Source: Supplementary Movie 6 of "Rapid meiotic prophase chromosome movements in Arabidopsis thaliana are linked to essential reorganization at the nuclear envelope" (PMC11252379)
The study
The authors film intact, freshly dissected anthers (male organs) by 3D confocal time-lapse, track centromeres in meiocytes (cells in meiosis) and in neighbouring somatic cells, and compare stages of meiotic prophase I and several mutants.

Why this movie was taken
It is one of four wild-type movies, one per stage (leptotene, zygotene, pachytene, diplotene); by file order this one is diplotene. The stage was set after filming by fixing, spreading and DAPI-staining the same anther. GFP-CENH3 (green) marks centromeres in all cells; REC8-RFP (magenta) specifically labels meiocytes. In a similar anther the paper attributes magenta signal at the anther edge to chloroplast background in somatic cells. One panel is seen in the frames supplied. The caption says tracking is shown for three meiocytes and several somatic centromeres. The acquisition lasted 113 s; no clock is seen, and the scale bar length is not given in the text available.

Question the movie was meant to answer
How do centromeres in meiocytes behave over about two minutes at this stage, compared with those in surrounding somatic cells?

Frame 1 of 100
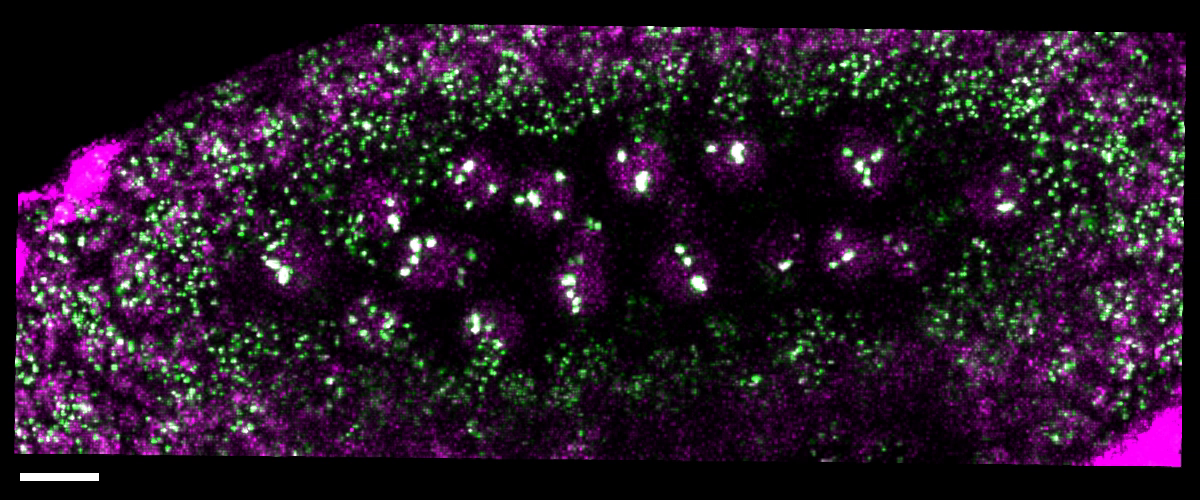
The meiocytes lie in the centre of this intact anther, surrounded by somatic cells of the tapetum and wall. Cohesin containing REC8 holds sister chromatids together along the meiotic chromosomes, so REC8-RFP fills about fifteen rounded meiocyte nuclei, separated by unlabelled space that is probably mostly cytoplasm. Magenta signal in the outer tissue is probably chloroplast background.

GFP-CENH3 marks the centromeric chromatin on which kinetochores assemble. Meiocytes show a few large, bright foci each, while somatic nuclei carry many smaller ones. Arabidopsis has five chromosome pairs, so foci this few and large suggest that homologous centromeres are still associated, or that several pairs have clustered, although some may be out of focus. In several meiocytes they lie along one side of the nucleus, perhaps near the envelope.

By file order this is diplotene, when the synaptonemal complex disassembles and homologues stay joined at crossovers; the frame alone cannot confirm that. In many organisms, SUN–KASH bridges carry cytoskeletal force across the nuclear envelope to prophase chromosomes. The film asks whether centromeres still travel at this late stage, with somatic centromeres in the same anther as the reference for tissue drift and background jiggle. One frame gives positions only, not motion.

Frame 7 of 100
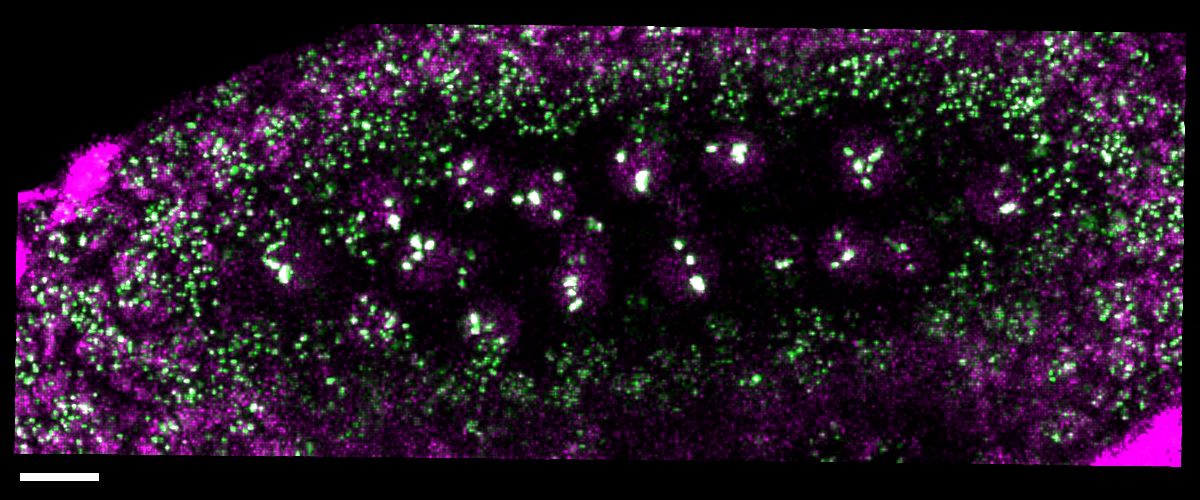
Over the first 14 s or so, the meiotic centromeres shift only locally, but already somewhat more than the somatic ones. A new picture arrives only about every 7 s. Most large GFP-CENH3 foci stay on their side of the nucleus and move only a few per cent of a nuclear diameter. Two meiocytes rearrange visibly: in a central one with three foci in a file, the outermost moves away from the middle one by nearly a tenth of a nuclear diameter, and in another an open arc of four foci draws closer together. No focus crosses a nucleus. Somatic centromeres hold their pattern, so the anther is not drifting sideways.

This argues against fast, long-range pulling of most centromeres during this interval. It could reflect weaker force transmission from the cytoskeleton at this stage, or chromosomes too constrained to respond. Motion faster than 7 s, or in depth, may be missed.

The REC8-RFP haze is about a tenth fainter. In Arabidopsis, WAPL does release much REC8 from chromosome arms during diplotene, before separase acts (PMC4102442, PMC6465247), but a fall this quick is more likely bleaching.

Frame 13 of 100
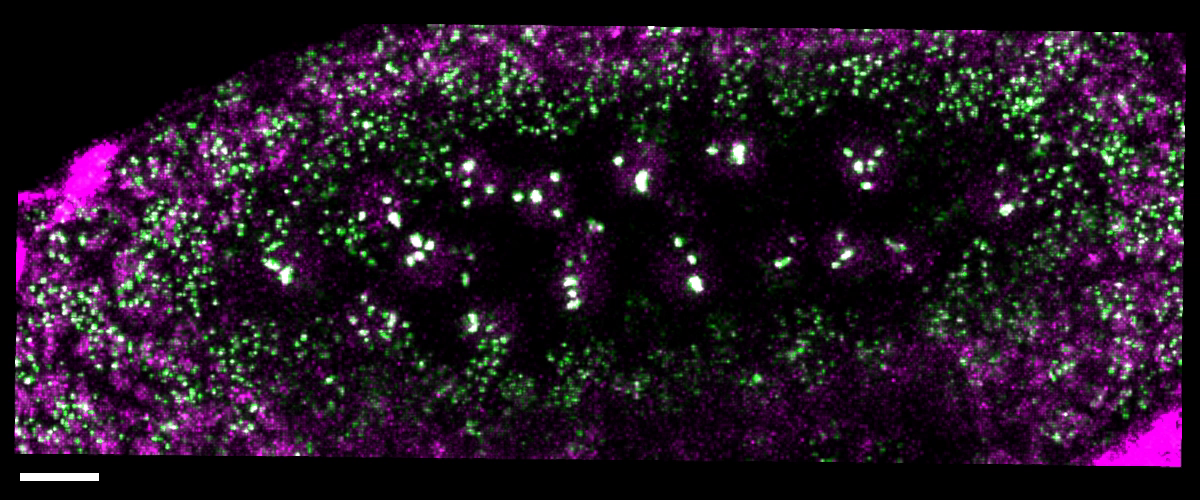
Meiotic centromeres stay confined from about 14 to 28 s, yet several groups change shape. The four foci that began as an open arc in one meiocyte keep drawing together. In a meiocyte toward the opposite end, a pair of touching GFP-CENH3 foci comes apart: one stays put while the other slides inward toward a small central focus. In the central meiocyte the middle focus edges away from its neighbours. These movements differ in direction from cell to cell and within one nucleus, so they are not whole-anther drift, and none shows that homologous centromeres have separated, because touching foci may belong to different bivalents.

Somatic centromeres keep their positions more closely, shifting about half as far on average as the meiotic foci. This fits chromosomes that are locally mobile, with little sustained cytoskeletal pulling, but with a picture only every 7 s rapid back-and-forth movement could be missed.

REC8-RFP dims further, though the meiocyte nuclei remain recognisable; bleaching remains likelier than cohesin removal.

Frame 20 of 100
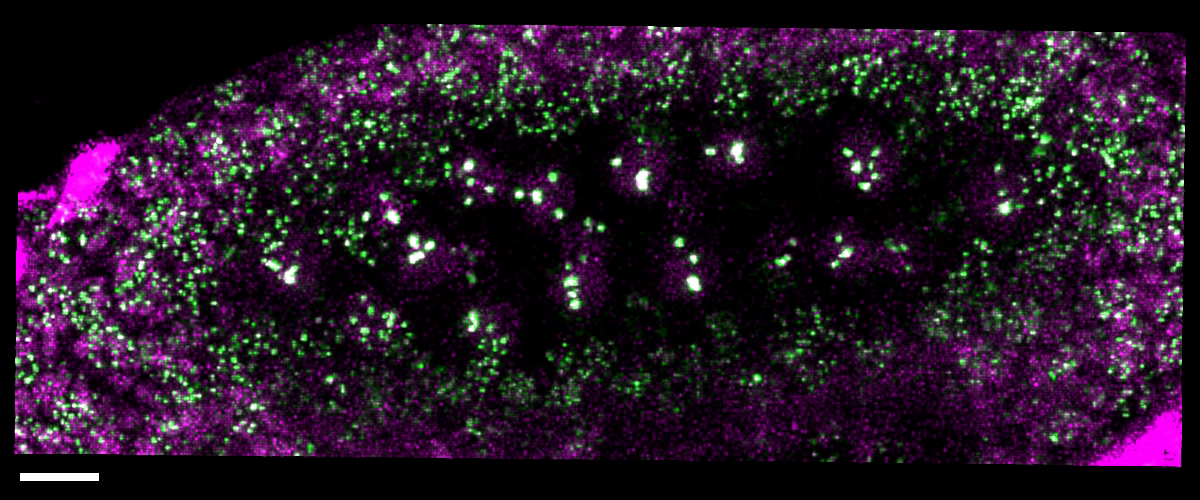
The meiotic centromeres keep rearranging locally between about 28 and 42 s. The liveliest case is the meiocyte toward one end whose touching pair came apart: the focus that slid inward meets the small central one at about 35 s, the two blur together, and by 42 s two foci are separate again with one farther out. This cell now shows six foci, but six could be counted from the start if the first touching pair counts as two, so its number has not risen. Six exceeds the five typical of Arabidopsis diplotene (PMC4102442), so one bivalent may have its homologous centromeres resolved, although an overlapping neighbour could add one.

At the other end, the four-focus cluster tightens a little more. These changes share no direction, so whole-anther drift is unlikely; local chromatin motion or slight nuclear rotation probably brings centromeres in and out of alignment. Somatic centromeres shift less and keep their pattern, so a modest meiotic excess is visible. REC8-RFP continues to mark the meiocyte nuclei, giving no sign of wholesale cohesin loss.

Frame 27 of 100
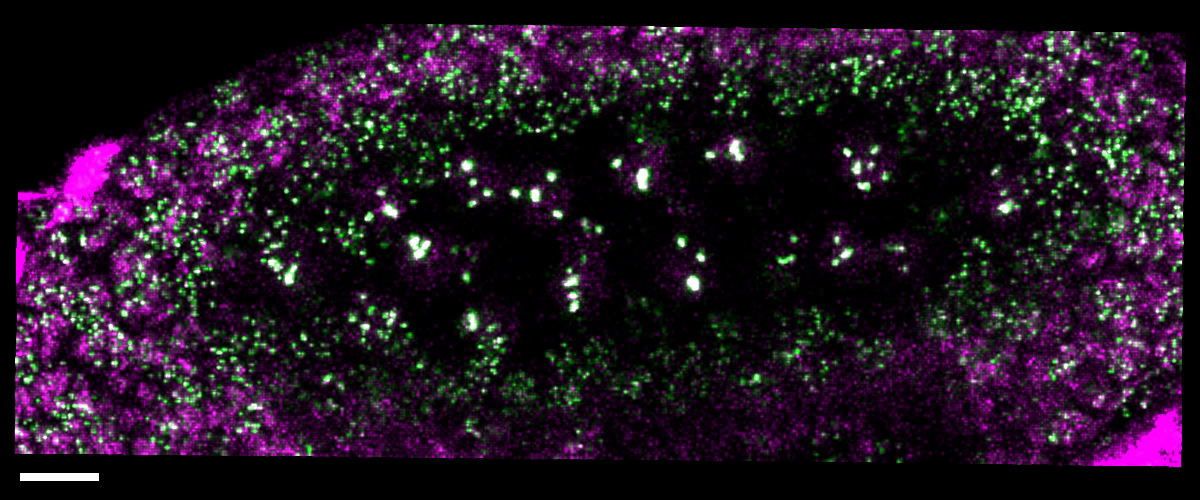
Two meiotic centromeres now travel steadily outward, between about 42 and 64 s. In the central meiocyte, the middle GFP-CENH3 focus moves sideways out of the file by about a tenth of a nuclear diameter, continuing a slow drift in the same direction, while its neighbours barely shift. In the six-focus meiocyte, the outer of the two foci that had met moves about as far or more toward the nuclear edge. Such persistence in one focus at a time looks less like random jostling; a weak pull, a turn of that chromosome, or slow nuclear rotation could each cause it.

The four-focus cluster toward the other end goes on contracting into a tight group without loosening. That may be real gathering of centromeres, or a turn that lines them up in depth.

Most somatic centromeres keep their pattern. One spot at that end, bright in both channels, moves slightly away from its row and brightens; it may be a plastid or an overlapping centromere. The meiotic foci move nearly twice as far as somatic ones over this interval.

The REC8-RFP haze is fainter in the latest frame, but it was still visible in the picture just before, so noise or bleaching remains likelier than cohesin release.

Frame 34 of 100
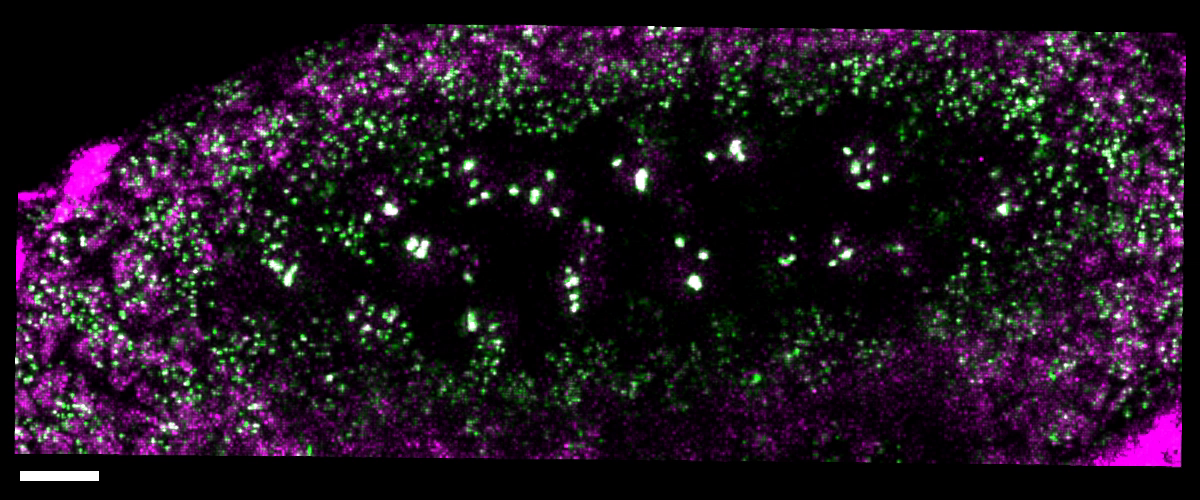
The meiotic centromeres go on rearranging without crossing their nuclei between about 64 and 78 s. The four-focus cluster toward one end reaches its tightest at about 71 s and then begins to loosen into two or three closely spaced foci. This return argues against lasting centromere fusion. In the central meiocyte, the middle GFP-CENH3 focus keeps moving outward in its earlier direction, by several per cent of a nuclear diameter, while the other foci in its file move less. In the six-focus meiocyte, the outer focus has stopped and the group keeps its place.

The somatic tissue is no less stable than before. The probable chloroplast signal flickers in fine texture as it has from one picture to the next throughout, and somatic centromere groups stay put with small changes in spacing and brightness. There is no sideways drift to explain the meiotic movement, which remains about twice the somatic shift over this interval, though still small.

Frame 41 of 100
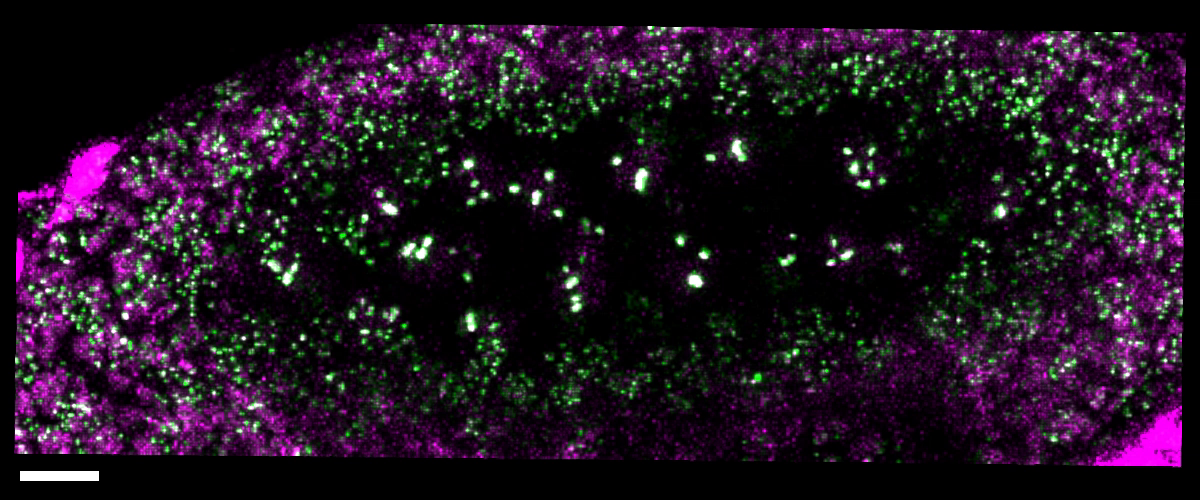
The meiotic centromeres still show only local rearrangement between about 78 and 92 s. Toward one end of the row, the once compact GFP-CENH3 cluster stretches and resolves into several adjoining foci without leaving its part of the nucleus. It opens along a different line from the arc it formed at the start. A group that closes up and reopens at a new angle is what slow turning of that part of the nucleus in depth would give, though independent movement of each centromere could too. In a meiocyte near the middle, two neighbouring foci in a file come close enough to touch. Neither shows homologues parting or centromeres fusing. In the central meiocyte the outward-moving focus pauses.

In the somatic tissue at the same end, two compact spots bright in both channels stand out. Neither is new: one had already detached from its row and brightened earlier, and the other brightens now where it already lay. They could be plastids or other autofluorescent bodies, or centromeres overlapping them. The nearby line of somatic centromeres holds its place, which argues against sideways tissue drift. Meiotic foci still move somewhat more than somatic ones.

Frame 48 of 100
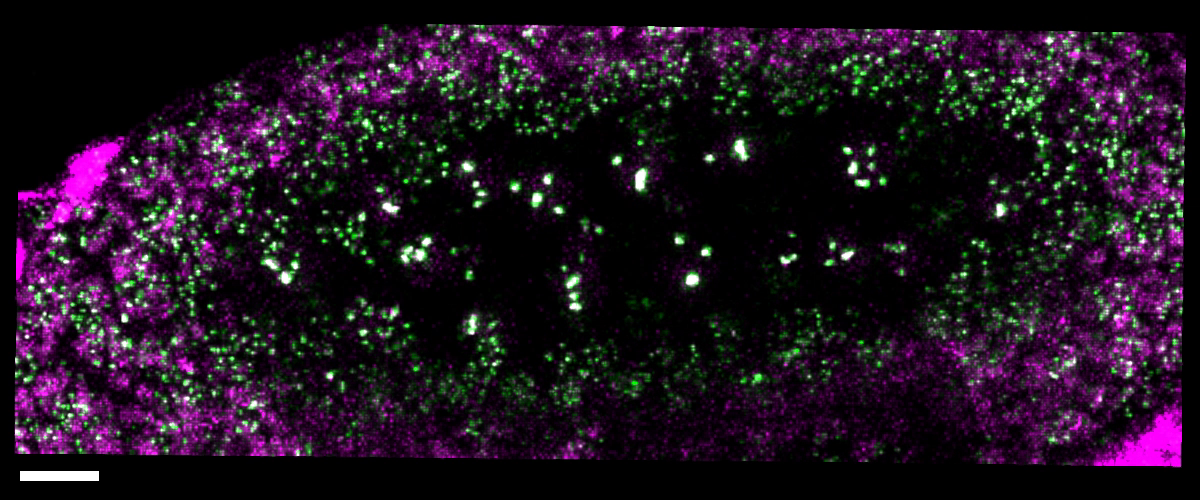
The meiotic centromeres end the acquisition still confined, over the stretch from about 92 to 113 s. Every meiocyte I can follow keeps its GFP-CENH3 foci in the same part of the nucleus. The reopened cluster toward one end stays stretched into separate adjoining foci and does not round up again. The six-focus meiocyte keeps six, with little change in spacing. In the central meiocyte the middle focus resumes its outward course and is now about a third of a nuclear diameter from where it began, while the other foci of that nucleus have moved much less.

Small shifts in most foci, with one slow and directed exception, fit chromosomes that are locally mobile but tethered, probably by their own chromatin and attachments. If the cytoskeleton still pulls on them, it does so weakly or on only a few chromosomes.

In the somatic tissue, the two spots bright in both channels persist and the nearby line of centromeres stays recognisable. Over this last stretch the somatic shift is nearly as large as the meiotic one. REC8-RFP in the meiocytes is down to about half its starting level, as bleaching would give.

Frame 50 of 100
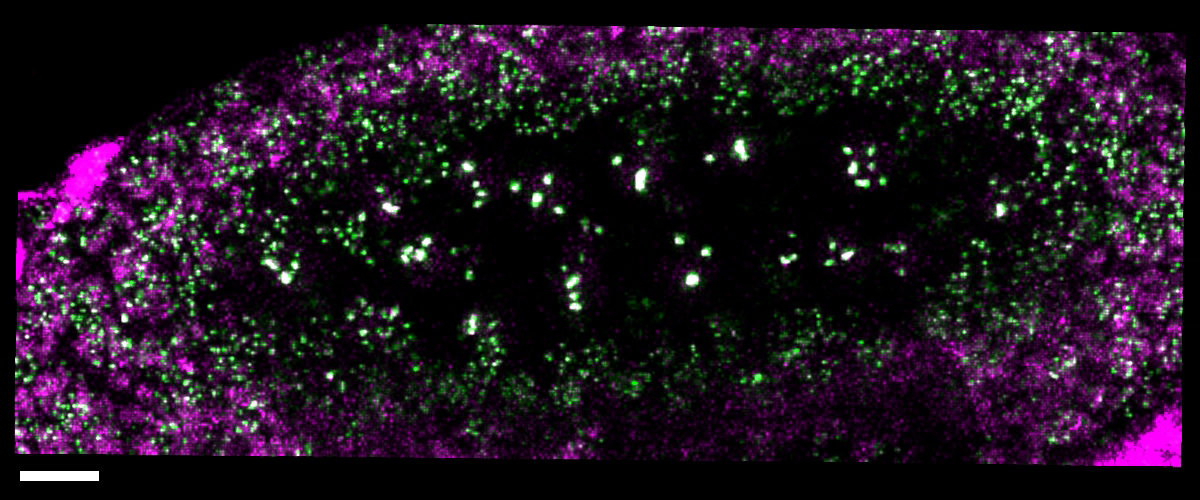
Neither the meiotic nor the somatic centromeres change here, because this is the same time point shown again. Every GFP-CENH3 focus I can follow keeps its place and shape, including the stretched cluster and the six-focus meiocyte, and the somatic centromeres and the probable chloroplast signal are just as unchanged.

That complete match, when even the noise texture usually changes every few frames, shows a repeated picture. The interval is therefore not evidence that the chromosomes have stopped moving, and it does not test for rapid jiggling. The last time point of the 113 s acquisition leaves this reading: local rearrangement within meiocyte nuclei, modestly greater than in the somatic reference, with one focus that travelled steadily.

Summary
Meiocytes in the centre of the anther carry REC8 cohesin on their chromosomes, and GFP-CENH3 marks the centromeres. Somatic tapetum and wall cells carry many smaller foci. By file order this is diplotene, when homologues should be held together by crossovers.

The first 50 frames hold the whole 113 s, as 17 pictures about 7 s apart; the rest replays the same period as centromere tracks for three meiocytes and a patch of somatic nuclei. Throughout, the large meiotic foci stayed in their own regions of the nucleus. One cluster contracted steadily until about 71 s, then reopened at a new angle and stayed open. In a central meiocyte the middle of three foci moved outward by about a third of a nuclear diameter. No focus crossed a nucleus, and the anther did not drift sideways measurably.

REC8-RFP in meiocytes fell to about half. WAPL does release arm REC8 during Arabidopsis diplotene (PMC4102442), but the signal fades at least as much in the leptotene, zygotene and pachytene movies, so bleaching is the likely main cause.

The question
At this stage meiotic centromeres move locally and slowly, modestly more than somatic ones. In the tracks, the mean shift per picture is about 1.7 times the somatic value, and net displacement over 113 s averages about a tenth of a nuclear diameter against about a twentieth. The excess remains without the most mobile focus and appears in a wider set of foci outside the tracked meiocytes; frames 1, 27, 41 and 50 show it. It is small beside the sister movies: the meiotic-to-somatic ratio is about 4.6 in zygotene and 2.7 in pachytene, where long curved tracks sweep through nuclei, but about 1.6 in leptotene. So movement appears to subside by diplotene without quite stopping. The limits are one anther per stage, only three tracked meiocytes, measurements in the plane of view, and sampling too slow for fast motion.

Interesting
First, foci within one nucleus move independently. The travelling focus in the central meiocyte takes a fairly straight path, unlike the other tracks, while its neighbours shift much less. A weak remaining pull on one chromosome could explain this, as could chromatin flexibility or a turn in depth; simple in-plane nuclear rotation fits poorly. Moderately sure of the motion, not the cause. Test: 3D tracking with a nuclear-envelope marker, in SUN-deficient mutants and after actin or microtubule drugs.

Second, one meiocyte carries six foci throughout. Touching foci come apart, and two meet and part at about 35 s, so apparent changes in number come from overlap. Five signals are typical of diplotene (PMC4102442), so a sixth may mean that one pair of homologous centromeres is apart while crossovers hold the arms. Low confidence, since a neighbouring cell could overlap. Test: count foci in full 3D stacks, with chromosome-specific labels and a synaptonemal complex marker.

Third, several meiocytes keep their centromeres toward one side of the nucleus. A nucleolus or envelope attachment could hold them there. The placement is fairly clear, but its cause is a guess. Test: image centromeres with nucleolar and envelope markers, and measure their distance to each in 3D.

